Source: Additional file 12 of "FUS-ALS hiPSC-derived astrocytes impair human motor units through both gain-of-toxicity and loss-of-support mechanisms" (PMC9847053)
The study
The authors grow human stem cell-derived motor neurons and astrocytes with human primary muscle cells in two-compartment microfluidic devices, and test how astrocytes carrying ALS-linked FUS mutations, or their gene-corrected controls, affect motor neurons and neuromuscular junctions (NMJs).

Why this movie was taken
It is one of a set comparing NMJ function between culture conditions. Here the motor neurons carry the FUS P525L mutation; the file name lists no astrocytes, so this appears to be the culture without them. Motor neurons sit in one compartment and send neurites through microgrooves into the compartment holding the myotubes. On day 28 myotubes were loaded with Fluo-4 (green, brighter when calcium rises), and 50 mM potassium chloride was added to the motor neuron compartment while Fluo-4 was recorded in the myotubes. Single panel, confocal, 10X objective. Frame interval, scale and the frame of potassium chloride addition are not given.

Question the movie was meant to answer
Does the Fluo-4 signal in the myotubes change when the motor neuron side is stimulated, and if so, in which cells and when?

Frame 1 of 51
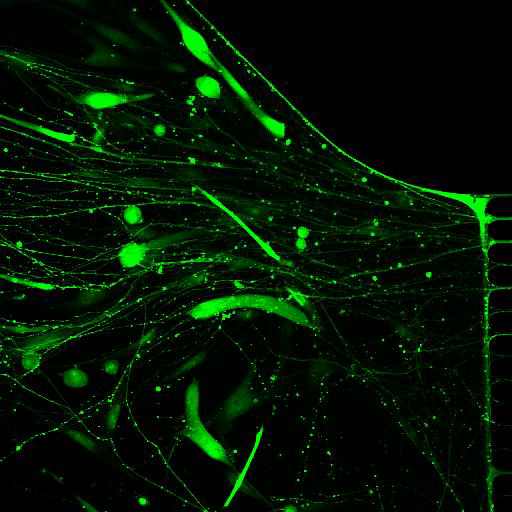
Motor neurons carrying FUS P525L, whose cell bodies lie outside this view, send neurites through the microgrooves into the muscle compartment. There the neurites fan out from the groove exits as fine, often beaded processes, running past and across the myotubes. They are visible because they have apparently taken up Fluo-4 too.

At a working NMJ, potassium depolarises the motor neuron, calcium enters its terminals and acetylcholine is released. Nicotinic receptors then depolarise the myotube, and its sarcoplasmic reticulum releases calcium, which Fluo-4 reports. If the grooves keep the potassium on the neuronal side, a myotube can respond only through its innervating axons. The P525L mutation disrupts the FUS nuclear localisation signal, and in other work mutant FUS impairs NMJs.

The muscle is probably at rest here, though one frame cannot show whether potassium has been added. Elongated, curved and branched myotubes lie among dimmer ones and rounded cells that are probably detached or unhealthy. Their unequal signal may reflect dye loading, thickness or resting calcium, so only a change over time will count as a response, and cells already near saturation could hide one. Neurites reach the muscle, but contact alone does not prove a functional synapse.

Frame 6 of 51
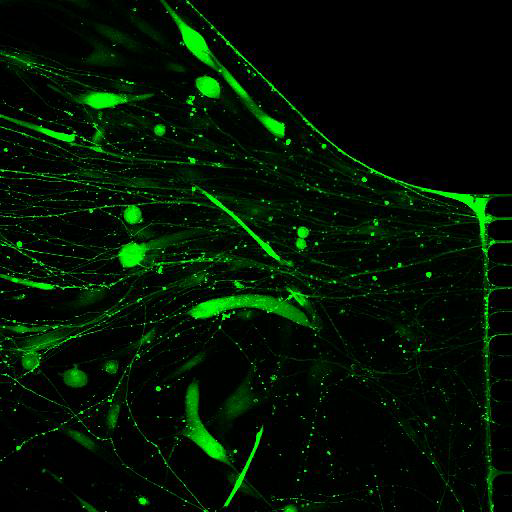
The myotubes stay at a steady calcium level through these first six frames. None brightens in Fluo-4, no wave travels along a fibre, and none shortens or shifts, so there is no sign of sarcoplasmic reticulum release strong enough to drive contraction. The curved myotube, the branched one below it and the dimmer fibres are the useful ones here, since they still have room to brighten; the brightest cells could hide a rise.

The neurites crossing them show no calcium rise either, which would be expected if potassium had depolarised the axons and the signal had reached these distal branches. Some fine neurites look slightly fainter, more likely from bleaching or a small focus change than from falling calcium.

This is probably the baseline before potassium, though a stimulus that failed to cross the NMJ would look the same in the muscle. Brief transients between frames could also be missed.

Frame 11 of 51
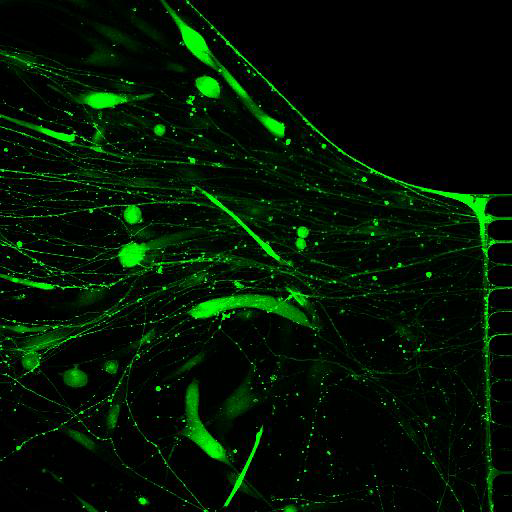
The motor axons start to raise their calcium while the muscle stays quiet. Fluo-4 climbs in the axons inside the microgrooves from about frame 9 or 10 and is roughly a quarter above its starting level by frame 11, nearly doubling in one groove. The neurites just outside the exits follow more weakly. This is what potassium on the neuronal side should do: depolarise the axons and open voltage-gated calcium channels. The gene-corrected and positive-control cultures in this set also change at about frames 9 to 10, so potassium was probably added then.

Focus recovering from a small dip around frame 7 explains part of the brightening of the finer, more distant neurites. It does not explain the grooves, where the axons brighten without becoming wider.

The myotubes show no matching rise. The curved and branched fibres and the dimmer ones keep their level and shape, so there is no sign of sarcoplasmic reticulum release or contraction. Axonal calcium is rising, but transmission has not yet produced a visible muscle response.

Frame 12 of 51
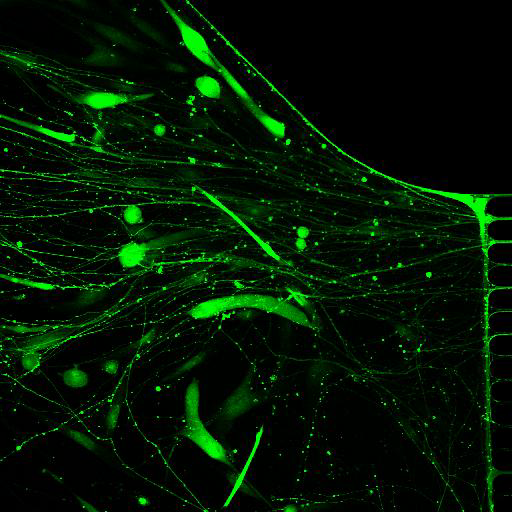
The motor axons keep raising their calcium over this one-frame step, and the muscle still does not answer. Fluo-4 in the axons within the grooves climbs to more than a third above its starting level, and the neurites just outside the exits rise to about a fifth above theirs. The rise has now lasted several frames and is strongest where the axons lie closest to the potassium, which supports depolarisation-driven calcium entry over flicker. Many finer neurites and dim fibres sharpen together in this frame, so a small focus change adds to the apparent rise farther out.

The curved and branched myotubes, the spindle-shaped fibre near the chamber wall and the dimmer fibres show no calcium transient and keep their outlines.

The axons are therefore responding before any readable myotube. Either too little depolarisation has reached their terminals, or the terminals it has reached do not yet drive the muscle.

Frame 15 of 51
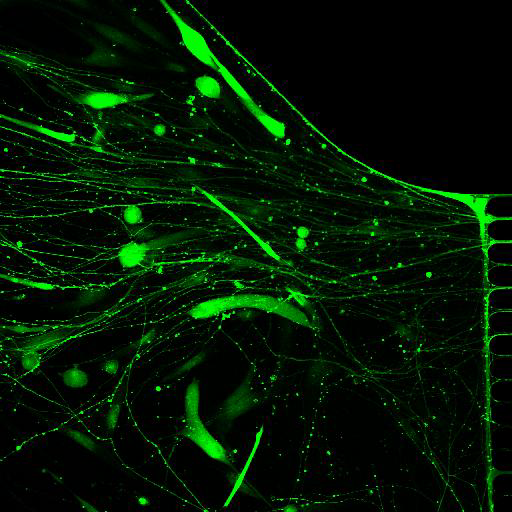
The spindle-shaped myotube beside the chamber wall raises its cytosolic calcium, the first clear muscle response in this movie. Its slender shaft is steady until frame 14. At frame 15 its upper part reaches saturation, the dimmer part before the swollen lower end brightens by about 70%, and the tapering far end by about half. The swollen parts were already near saturation. One frame interval covers the whole change, so the start site is unresolved. Such a rise probably reflects sarcoplasmic reticulum release triggered by membrane depolarisation, but the fibre does not visibly shorten.

The axons in the grooves have gone on rising and now carry about one and a half times their starting Fluo-4. The fibre fires five or six frames after that rise began, an order that fits release of acetylcholine from depolarised P525L axons. The neighbouring spindle cell, the curved and branched myotubes and the dimmer fibres show no such jump, which argues against a focus shift or potassium flooding the muscle side. A spontaneous transient cannot be excluded, because no single innervating axon can be traced to this fibre and receptors were not blocked.

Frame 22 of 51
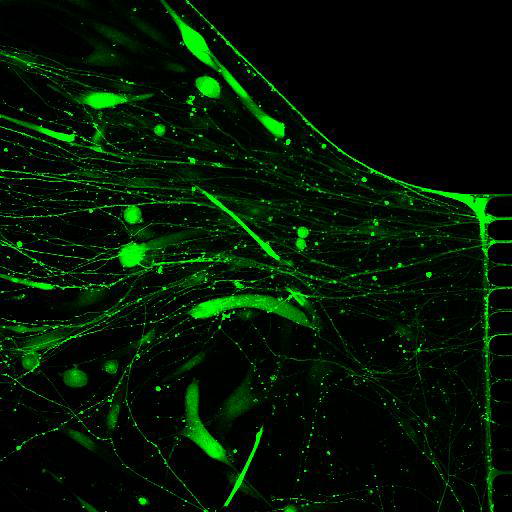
The spindle-shaped myotube beside the chamber wall clears most of the calcium it raised at frame 15. Fluo-4 in the lower part of its slender shaft falls from frame 16, is half recovered after about three frames, and by frame 22 has lost most of its rise; the upper shaft is still clearly elevated. A rise within one frame followed by a decline over several fits a single transient: calcium enters the cytosol quickly, then is probably pumped back into the sarcoplasmic reticulum by SERCA, with some extruded across the membrane. Bleaching is unlikely, because neighbouring fibres do not fade in step. The fibre does not fire again, and its recovery argues against irreversible calcium overload.

The axons in the grooves peak at about 1.6 times their starting Fluo-4 around frame 16, then ease to about 1.4 times by frame 22, still well above baseline. The neurites near the exits follow the same course more weakly. The curved, branched and dimmer myotubes show no transient and keep their shape. The axons therefore hold raised calcium while only one readable myotube has responded, which suggests sparse transmission, although that response could still be spontaneous.

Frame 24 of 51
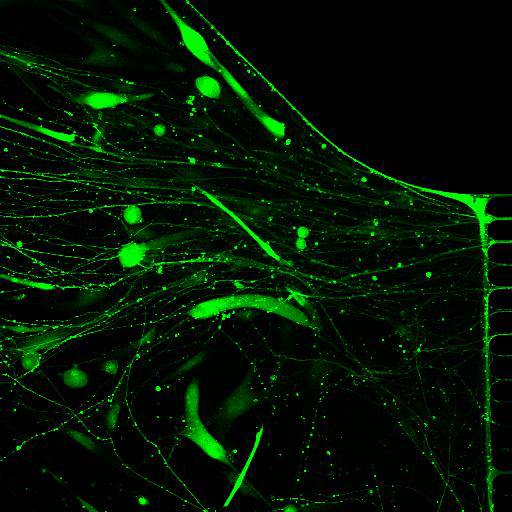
The spindle-shaped fibre beside the chamber wall completes most of its recovery. Fluo-4 in its slender shaft drops further from frame 22 to 24 and comes close to its level before the transient, so calcium clearance has nearly restored the cytosol. The fibre does not fire again, and its neighbours, including the curved and branched myotubes, show no transient or shortening.

The neurites, the spindle shaft and several dim fibres fade together in these two frames, so a focus change contributes. The axons in the grooves also ease, yet remain about a quarter above their starting Fluo-4, so they have not returned to rest.

The lack of a repeat does not settle what caused the transient. Sustained high potassium can inactivate sodium channels, so motor axons may fire briefly and then stop while their calcium stays raised; a spontaneous muscle event could equally occur once. Across the visible muscle, any drive from the P525L neurons remains sparse so far.

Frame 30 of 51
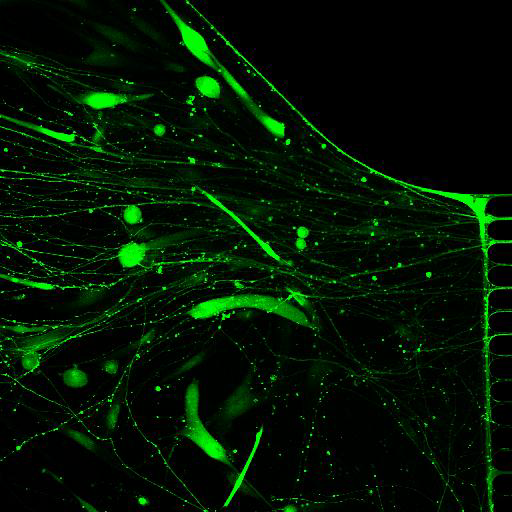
The motor axons begin a second calcium rise while the muscle remains quiet. From about frame 26 or 27 Fluo-4 climbs again in the axons inside the grooves and reaches about 1.6 times its starting level by frame 30, matching the first peak. Some grooves that barely responded the first time now join in. Focus is poor at this point and dims the finer neurites and faint fibres, yet the axons in and near the grooves brighten against that trend, so calcium entry is the better explanation. Potassium may still be spreading along the grooves, or the axons may be accumulating calcium they cannot clear.

The spindle-shaped myotube beside the chamber wall holds its recovered level along the slender shaft and shows no second transient. The curved, branched and dimmer myotubes neither fire nor shorten, although brief events between frames could be missed.

Renewed axonal calcium without a muscle response points to few functional NMJs, or to axons held depolarised without firing. Depleted transmitter or desensitised receptors could also contribute.

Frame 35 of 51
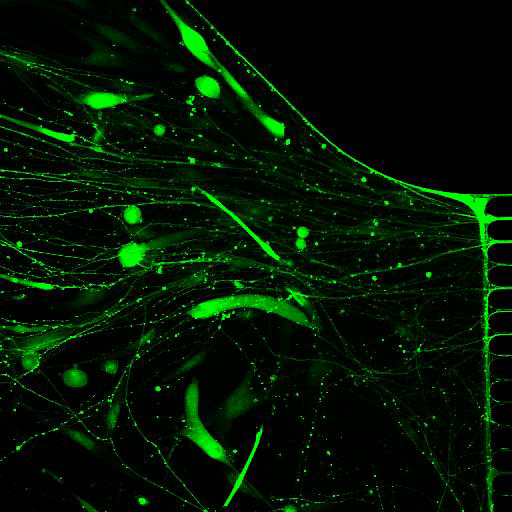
The motor axons raise their calcium past the first peak. By frame 35 the axons in the grooves carry about twice their starting Fluo-4, and the neurites just outside the exits are more than a third above theirs. The rise becomes weaker with distance from the grooves and is small around the myotubes. The fine, distant neurites stay faint until about frame 34 because focus is poor, but resting muscle imaged at the same focus in frames 7 and 8 has the same brightness as now, whereas the groove axons have doubled. The gradient suggests that depolarisation or calcium entry is strongest next to the potassium and fades along the axons, though thin distal branches also report calcium poorly.

The spindle-shaped fibre beside the chamber wall keeps its slender shaft at its recovered level and does not fire again. The curved, branched and dimmer myotubes show no transient or shortening.

The single transient at frame 15 thus remains the only clear muscle response, even though calcium in the P525L axons near the grooves is now higher than it was then.

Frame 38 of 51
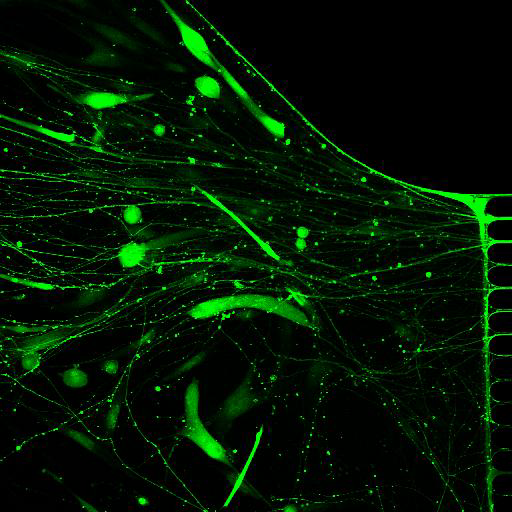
The motor axons hold high calcium while the myotubes stay at rest. Fluo-4 in the groove axons levels off at about 2.2 times its start, and in the neurites just outside the exits it is still rising, to about one and a half times by frame 38. A long branch running from an exit toward the muscle brightens along with them. This sustained load fits axons that stay depolarised, with calcium entry now balanced by pumping in the grooves.

The spindle-shaped fibre beside the chamber wall shows no transient in its slender shaft, still dimmest just before the swollen lower end, so it has not released calcium again. The curved, branched and dimmer fibres neither fire nor shorten, and the thin, straight fibre among the neurites is too close to saturation to show a rise. Dim fibres and distant neurites recover some brightness together as focus improves.

The quiet muscle beside calcium-loaded axons indicates that transmission to the readable fibres is failing or absent at this stage. Calcium in the terminals themselves is not resolved at this magnification, so the step that fails is unknown.

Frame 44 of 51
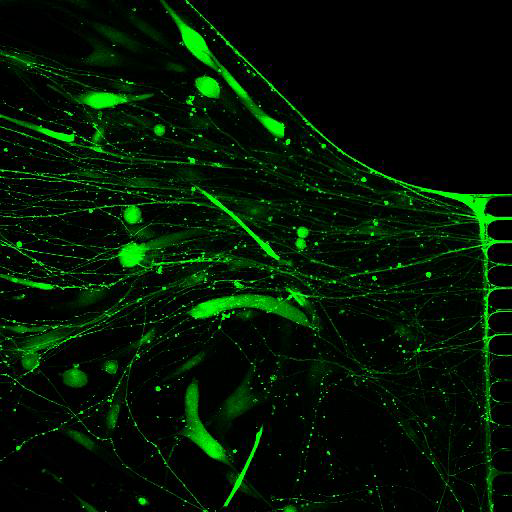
The calcium rise in the motor axons crests in the grooves and persists beyond them. Groove Fluo-4 peaks near frames 39 and 40 at about 2.3 times its starting level and has just begun to ease by frame 44. The neurites outside the exits continue upward to about 1.6 times theirs, and the long branch toward the muscle is also clearly brighter. Calcium in the grooves may now be cleared slightly faster than it enters, while the stretch beyond the exits still gains.

The readable muscle stays at rest. The spindle-shaped fibre beside the chamber wall does not fire again, and the curved and branched myotubes show no transient or shortening. The tapering process on the large rounded cell looks stronger, but other dim fibres brighten in step with it and it only regains the level it had around frame 17. Improving focus therefore explains it better than a calcium response.

The axons' strongest calcium signal thus passes without a visible muscle response.

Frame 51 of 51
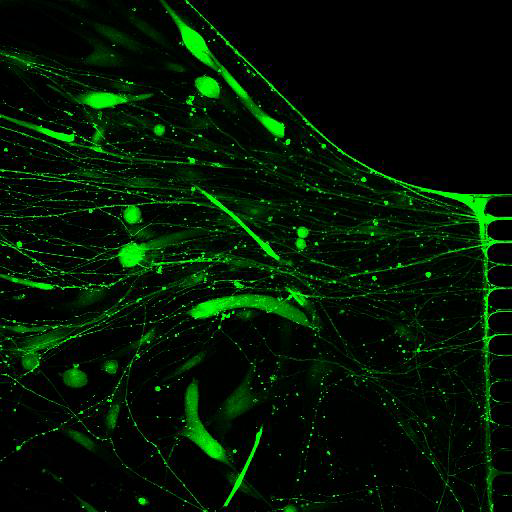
The muscle ends the recording at rest while the motor axons still carry raised calcium. Fluo-4 in the groove axons declines from about 2.2 to 1.8 times its starting level between frames 44 and 51, so these axons are slowly clearing calcium or bleaching. The neurites just outside the exits hold at about 1.65 times theirs. The spindle-shaped fibre does not fire again, and the curved, branched and dimmer myotubes show no transient or shortening. The tapering process on the large rounded cell stays level.

Across the movie, the P525L axons respond in two phases, the second larger, yet only one readable myotube produces a clear transient, at frame 15. The neurons were therefore probably stimulated, and the drive to this muscle is very sparse. Few NMJs may work, or the axons may have fired only briefly before staying depolarised. In other work human FUS-ALS motor neurons also evoke weaker calcium responses in myotubes [PMC13759529]. A spontaneous muscle event remains possible, and one field cannot assign the quiet muscle to FUS P525L or to missing astrocytes.

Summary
FUS P525L motor neurons send neurites through the microgrooves and across the myotubes. At a functional NMJ, potassium applied to the neurons should trigger acetylcholine release, depolarise the myotube and release sarcoplasmic reticulum calcium, which Fluo-4 reports. The axons respond first. Their Fluo-4 in the grooves climbs from about frame 9 or 10, peaks near frame 16 at about 1.6 times its start, and eases to about a quarter above it by frame 24. It rises again from about frame 26 or 27, reaches about 2.3 times its start near frame 40, and declines to 1.8 times by frame 51. The neurites just outside the exits follow more weakly, and the rise fades with distance. A slow focus wander, worst near frames 7 and 30, also dims and brightens fine neurites and faint fibres together, but it does not account for the groove signal. The readable muscle stays at rest through frame 14. At frame 15 the spindle-shaped myotube beside the chamber wall raises its calcium along its shaft within one frame interval, five or six frames after the axons began. It clears most of the rise by about frame 24, probably through SERCA pumping, and does not visibly shorten. No other readable myotube fires, and this one does not fire again.

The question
The movie largely answers this. When the axons respond, Fluo-4 clearly changes in one myotube, the spindle-shaped fibre beside the chamber wall: it rises at frame 15, is half recovered about three frames later and is nearly back by frame 24. The curved, branched and dimmer fibres show no transient, so there is no widespread muscle response. Near-saturated cells and events between frames could hide others. The time of potassium addition is not stated, but the axonal rise here and changes at about frames 9 to 11 in five other recordings of this set, including the gene-corrected neurons and the myotube positive control, place it near frame 9. In the gene-corrected culture without astrocytes, several myotubes rise within a few frames of that time. That is one field of each, so it does not by itself attribute the quiet muscle to FUS P525L. The order fits a nerve-evoked response in the spindle-shaped fibre, but without receptor block a spontaneous transient remains possible.

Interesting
1. The spindle-shaped fibre raises calcium without visibly shortening. Its contractile apparatus may be immature, or adhesion may hold its ends; contraction could also be too small or brief to see. Confidence is moderate for the lack of shortening and low for the cause. Faster imaging, sarcomeric actinin staining and caffeine would test this.

2. Axonal calcium rises in two phases, and the larger second phase evokes no visible muscle response. Axons may fire briefly and then stay depolarised without firing, transmitter or receptors may be exhausted, or few contacts may be synapses. In other work FUS-ALS motor neurons are hypo-excitable and drive myotubes weakly [PMC13759529]. Confidence is high for the mismatch and low for its cause. Recording from axons and muscle together would test firing, bath acetylcholine would test muscle competence, tubocurarine would test whether responses are nerve-evoked, and bungarotoxin with synaptophysin would locate NMJs.

3. The axonal rise is strongest in the grooves and fades toward the muscle. Depolarisation may weaken along the axons, potassium may leak into the grooves and act there directly, or thin branches may simply report calcium poorly. Confidence is high for the gradient and low for the cause. Tetrodotoxin, and a tracer dye added with the potassium, would separate these.

4. Thin straight fibres and rounded cells keep near-saturated Fluo-4 throughout. They may have high resting calcium and be unhealthy, or simply be thick or heavily loaded. Confidence is low. Ratiometric Fura-2 and a viability dye would separate these, and lower gain would reveal hidden responses.

